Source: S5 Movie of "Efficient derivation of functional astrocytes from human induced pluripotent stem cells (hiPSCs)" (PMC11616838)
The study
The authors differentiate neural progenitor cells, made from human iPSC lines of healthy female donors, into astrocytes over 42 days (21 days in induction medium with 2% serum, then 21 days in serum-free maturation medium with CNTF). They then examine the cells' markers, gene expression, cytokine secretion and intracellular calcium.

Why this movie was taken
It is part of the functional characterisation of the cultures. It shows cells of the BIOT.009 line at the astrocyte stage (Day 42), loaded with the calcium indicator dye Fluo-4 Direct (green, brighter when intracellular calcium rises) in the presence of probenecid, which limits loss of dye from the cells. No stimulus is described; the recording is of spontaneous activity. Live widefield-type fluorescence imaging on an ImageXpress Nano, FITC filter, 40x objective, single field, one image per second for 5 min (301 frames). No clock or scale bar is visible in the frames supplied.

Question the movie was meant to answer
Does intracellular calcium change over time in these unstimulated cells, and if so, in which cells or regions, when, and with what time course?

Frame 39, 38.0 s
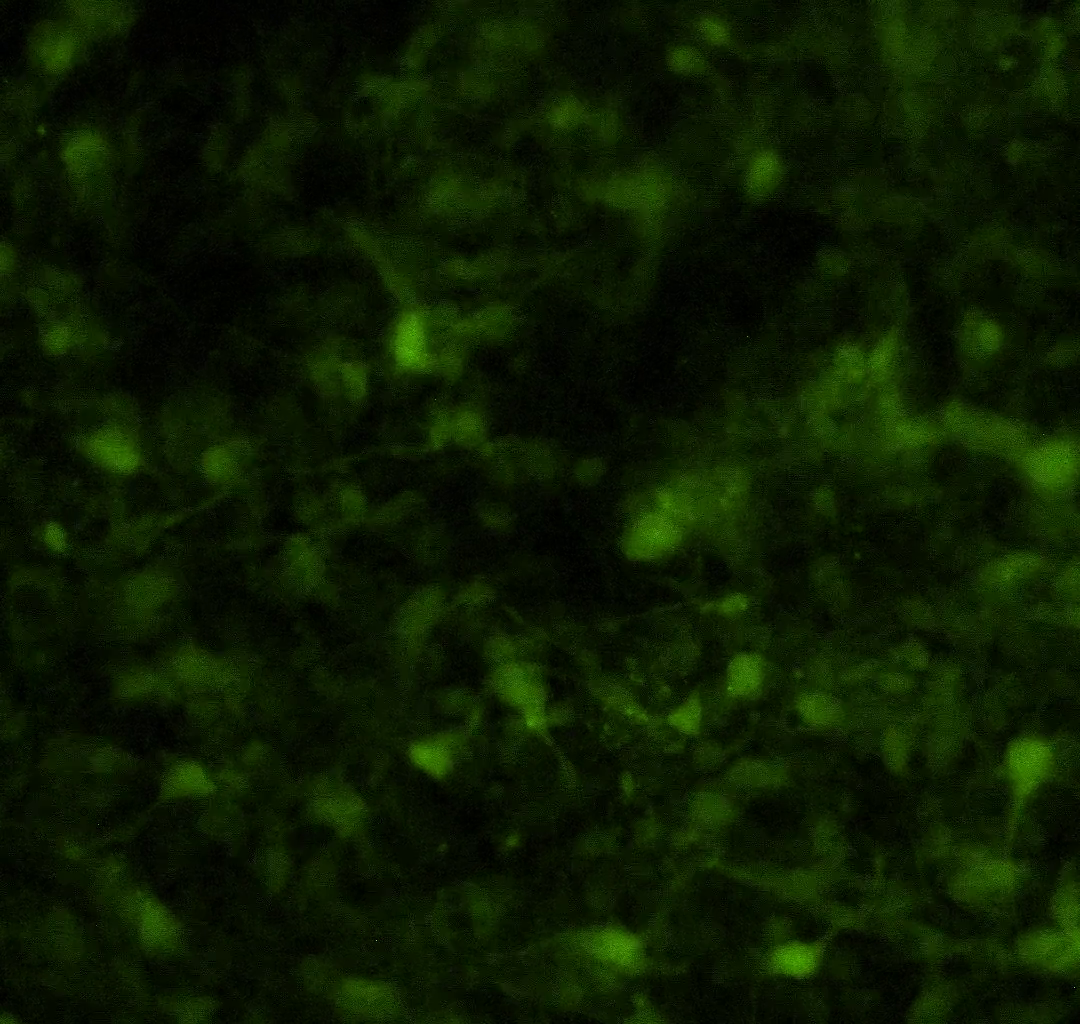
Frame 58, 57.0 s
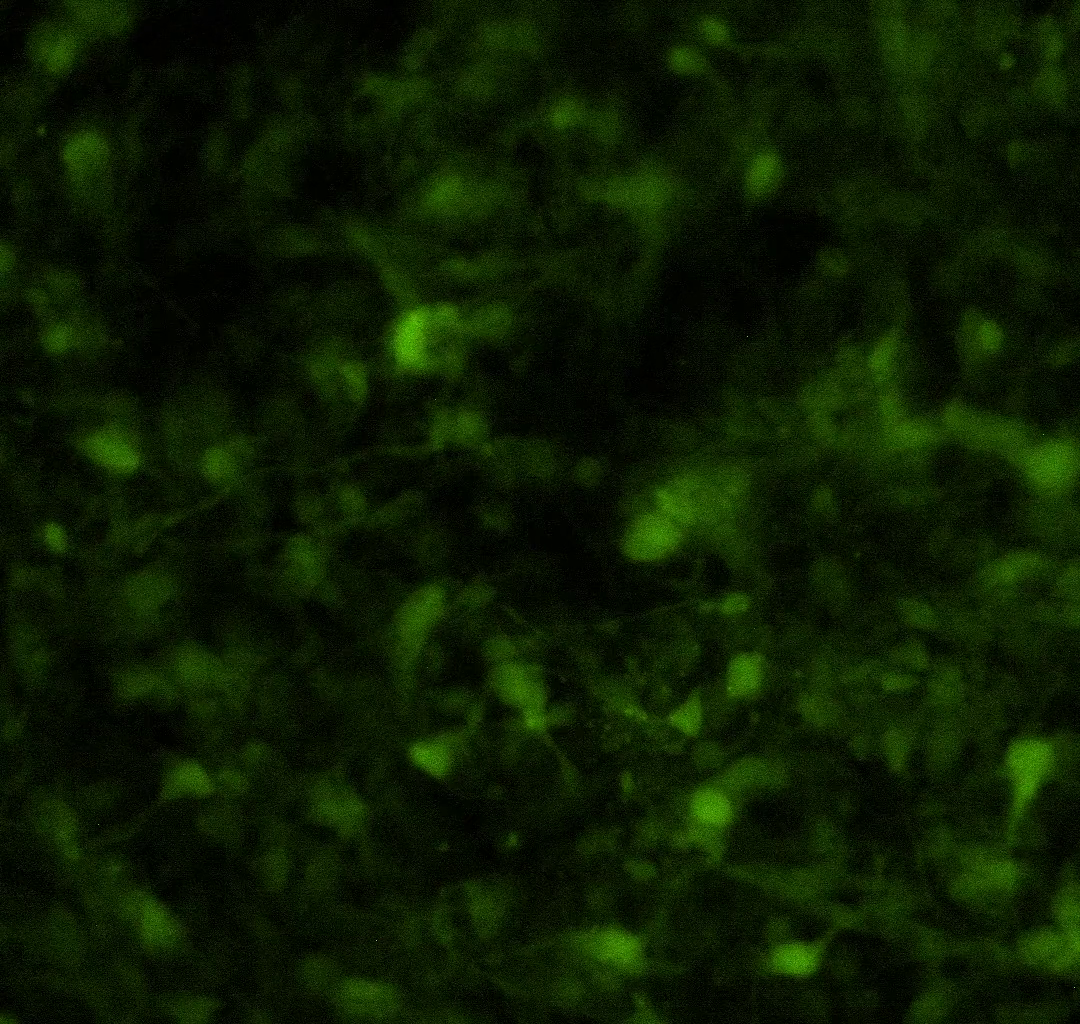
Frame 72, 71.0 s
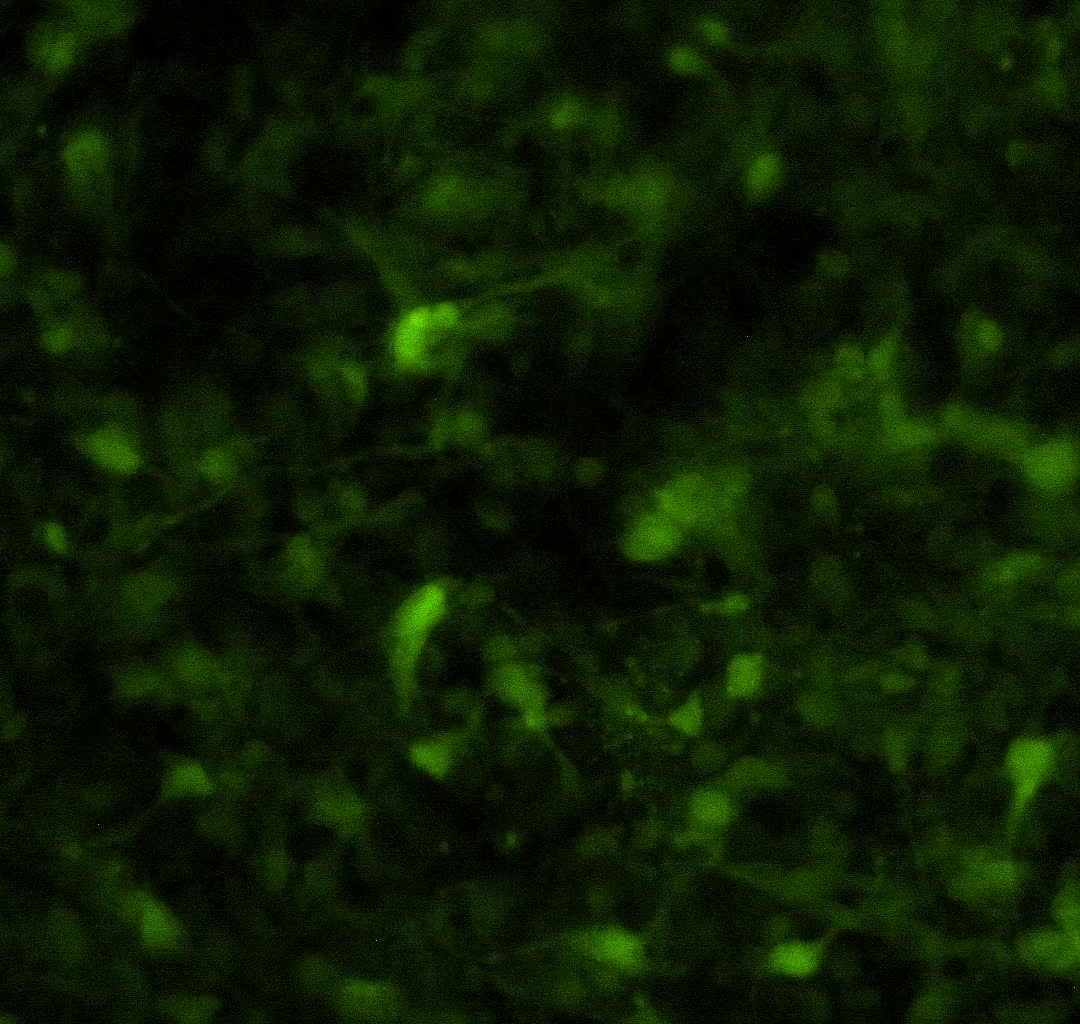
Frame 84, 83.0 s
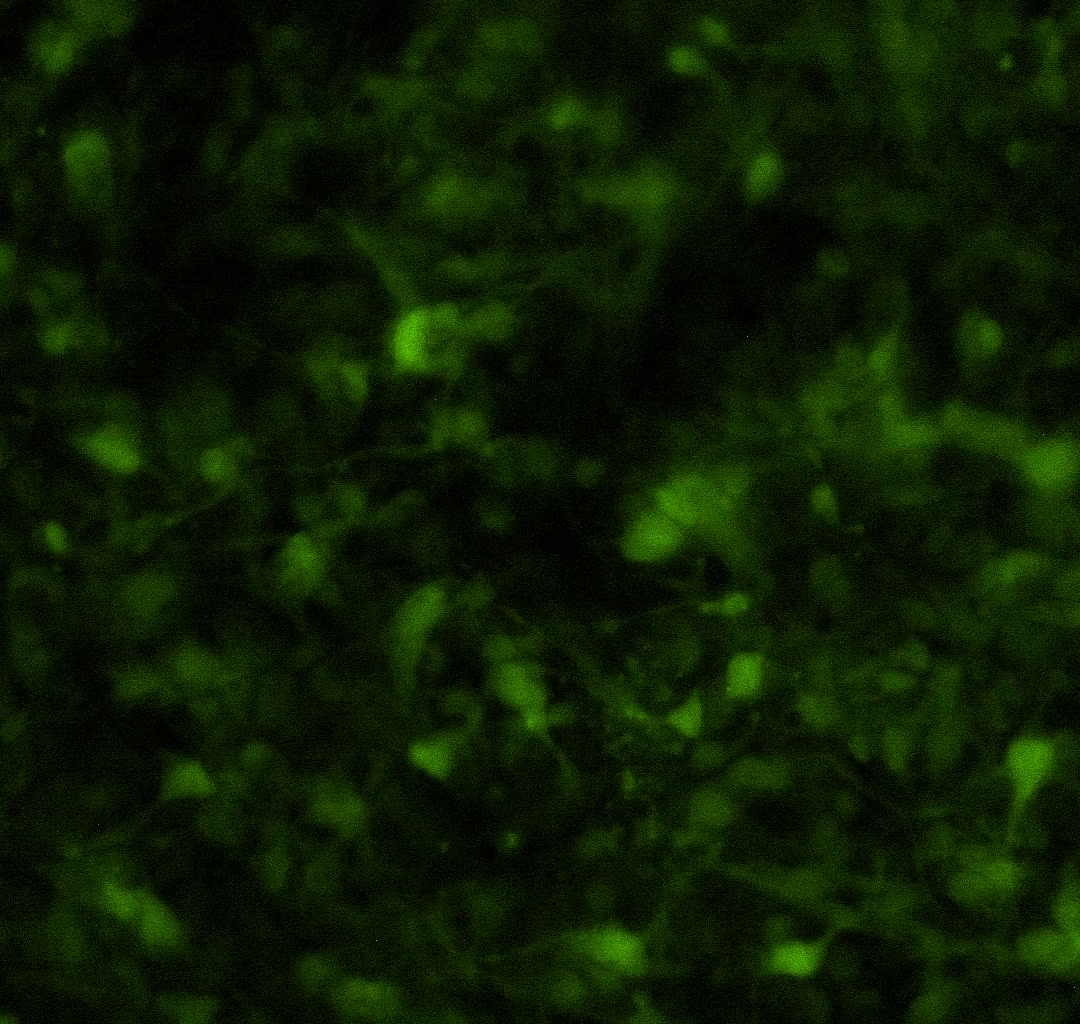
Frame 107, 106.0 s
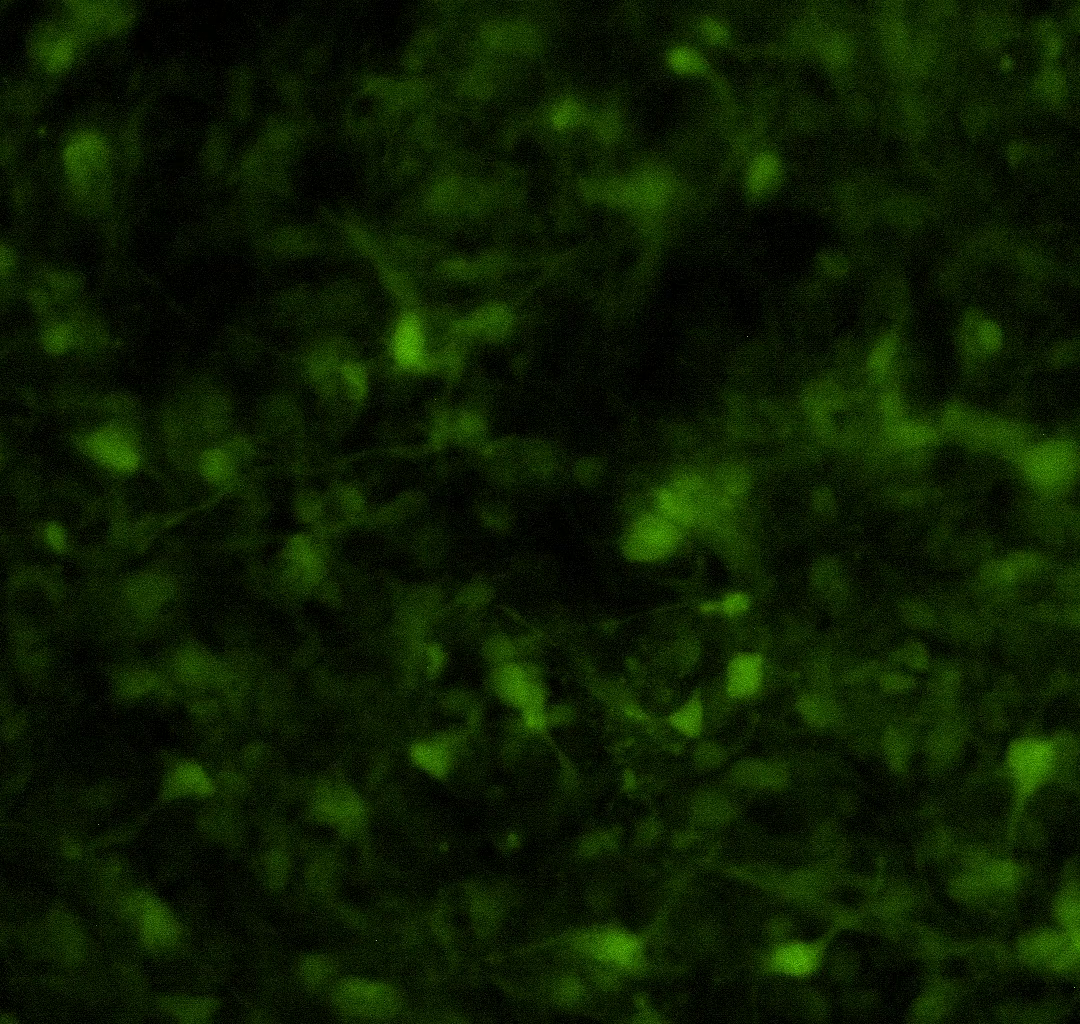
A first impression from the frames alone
A distal process fires five waves about every 25 s, and the soma answers only the first, third and fifth. Waves leave the loop near 28, 53, 78, 102 and 127 s. The soma peaks near 41, 91 and 137 s and stays dark after the second and fourth waves. An alternating 2:1 response is what a conducting element near its refractory limit shows, as in cardiac conduction block, but inside what is probably one non-excitable cell. Two explanations compete: the soma recovers in more than 25 but less than 50 s, or each wave differs in strength. That process and soma are one cell is inferred from continuity. Five cycles are few.

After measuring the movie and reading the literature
Cell body fires beside every second process wave
In one cell of an astrocyte culture, calcium waves travel along a long process about every 25 seconds while the cell body it reaches fires about every 45 seconds, pairing with every other wave for three minutes; some waves seem to trigger the body, but at other times the body starts first.

Calcium waves in astrocyte processes do not always reach the cell body, and what decides this is open. This movie holds one clear-looking example, counted in one process/soma pair.

Limits first. In 3 of 6 paired events the body rises before the wave arrives. Cause was not tested, and no label proves that process and body are one cell.

What is seen: nine waves along a long process at lower left, the first seven about 25 s apart, and seven peaks in the body about 45 s apart. Up to 182 s the body pairs with waves 1, 3, 5 and 7 and skips 2, 4 and 6; then pairing is one to one. The first reader's pattern is real and two waves longer than described.

"The soma answers" is too strong. Waves 1, 3 and 8 clearly arrive before the body fires. In waves 5 and 7 the nearby process is still at baseline when the body rises, and in wave 9 the body also leads.

Why are waves skipped? All three skipped waves arrive 21-24 s after the body's previous peak, whereas accepted waves arrive after 35 s or more. Two of the three are normal at the far end and comparable with accepted waves at 150-185 px; the third was weak from the start. At 190-230 px and, with a matched baseline, at the neck the skipped waves are weaker, so loss may begin before the body. Small rises of 1-3 units in the body follow skipped waves.

Two loosely coupled rhythms, with recovery in the body, fit best. Independent rhythms give the alternation in 0-3% of simulations for a 42-45 s body period, but up to 7-9% for a regular 48-50 s one. Refractory block remains an inference.

None of five other movies gave a clear second case; most are at lower magnification.

The paper plots this same body as Fig 5D (r = 0.99) but not the process. That panel is captioned BIOT.021 while the movie is labelled BIOT.009, and Fig 5C matches a cell in S4, labelled BIOT.021. The line labels conflict, which matters to anyone comparing lines.

Nearest known: cells pulsed with carbachol skip beats and leave sub-threshold spikes; mouse astrocyte events fade before the soma depending on recent calcium. New is only one spontaneous process/soma case. Sparse labelling and controlled pacing of the process would decide it.

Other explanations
1. Independent oscillators, chance ratio: about 25%. For: soma leads in 3 of 6 events, lag drifts (+4.6, +4.0, -0.1, +0.5, +3.6, -3.0 s), chance up to 9% under some settings, the unlinked cell at (30,660) also beats near 25 s, and the field has 30 alternating pairs against 18-29 by chance. Against: waves 1, 3, 8 visibly enter the soma.
2. Strict 2:1 conduction block into a passive soma (first reader): about 12%. For: 2 clean skips, slightly slower skipped waves. Against: soma-led events and ramp before wave 5.
3. Skipped waves weaker: rejected at the loop for 2 of 3, true for wave 6; closer to the soma it remains possible (part of the remaining 18%).
4. Two different cells meeting at the neck: about 30% as a structural question, compatible with any timing model. For: dense culture, a bright soma lies over the strand near (190,785). Against: unbroken kymograph, overlapping correlation maps.
5. Artefact: under 2%. The neighbour at (65,825) flares at 60 s while the soma stays flat; frame median varies only about 0.3 units.

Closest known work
Nearest: PMC3009597 (opened, passages): cells given periodic carbachol pulses skip calcium beats as the rest period shortens, often leaving small sub-threshold spikes. Same: skipping and small residual responses. Differs: imposed pulses, whole cells.
PMC11089000 (opened, passages): in mouse hippocampal astrocytes some events start in distal processes and fade before the soma; at low arousal propagation is less likely after high calcium in the previous 20 s. Same: history-dependent failure to reach the soma. Differs: in vivo, no regular alternation.
PMC11649242 (opened, passages): the soma fires if over about 23% of the arbor is active, after which spread reverses outward. Same: threshold, reversal. Differs: spatial, stimulus-evoked.
PMC6284150: search abstract only.
Left as new: one spontaneous case of sustained 2:1 pairing between a process and the soma it reaches, in human iPSC-derived cells. Not found in 7 searches of the open literature.

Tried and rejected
Weak waves at the loop as cause of skips 2 and 4 (rejected; true for wave 6). My first statement that waves 2 and 4 roughly halve by 150-185 px: withdrawn, since measured before the soma rises they overlap accepted waves. My first statement that wave 4 equals accepted waves at the neck: holds only with a quiet-period baseline (3.4), not the matched one (1.1+-0.9). Blur from the neighbour at (65,825). Frame-wide brightness cycling. The cell at (485,915) as source of every wave: no matching peaks at 82, 132 or 214 s. S3 and S4 traced pairs: noisy or unconvincing. Link to the cell at (30,660): correlation 0.45, shifted values up to 0.48. A check gave no output; redone in checks.

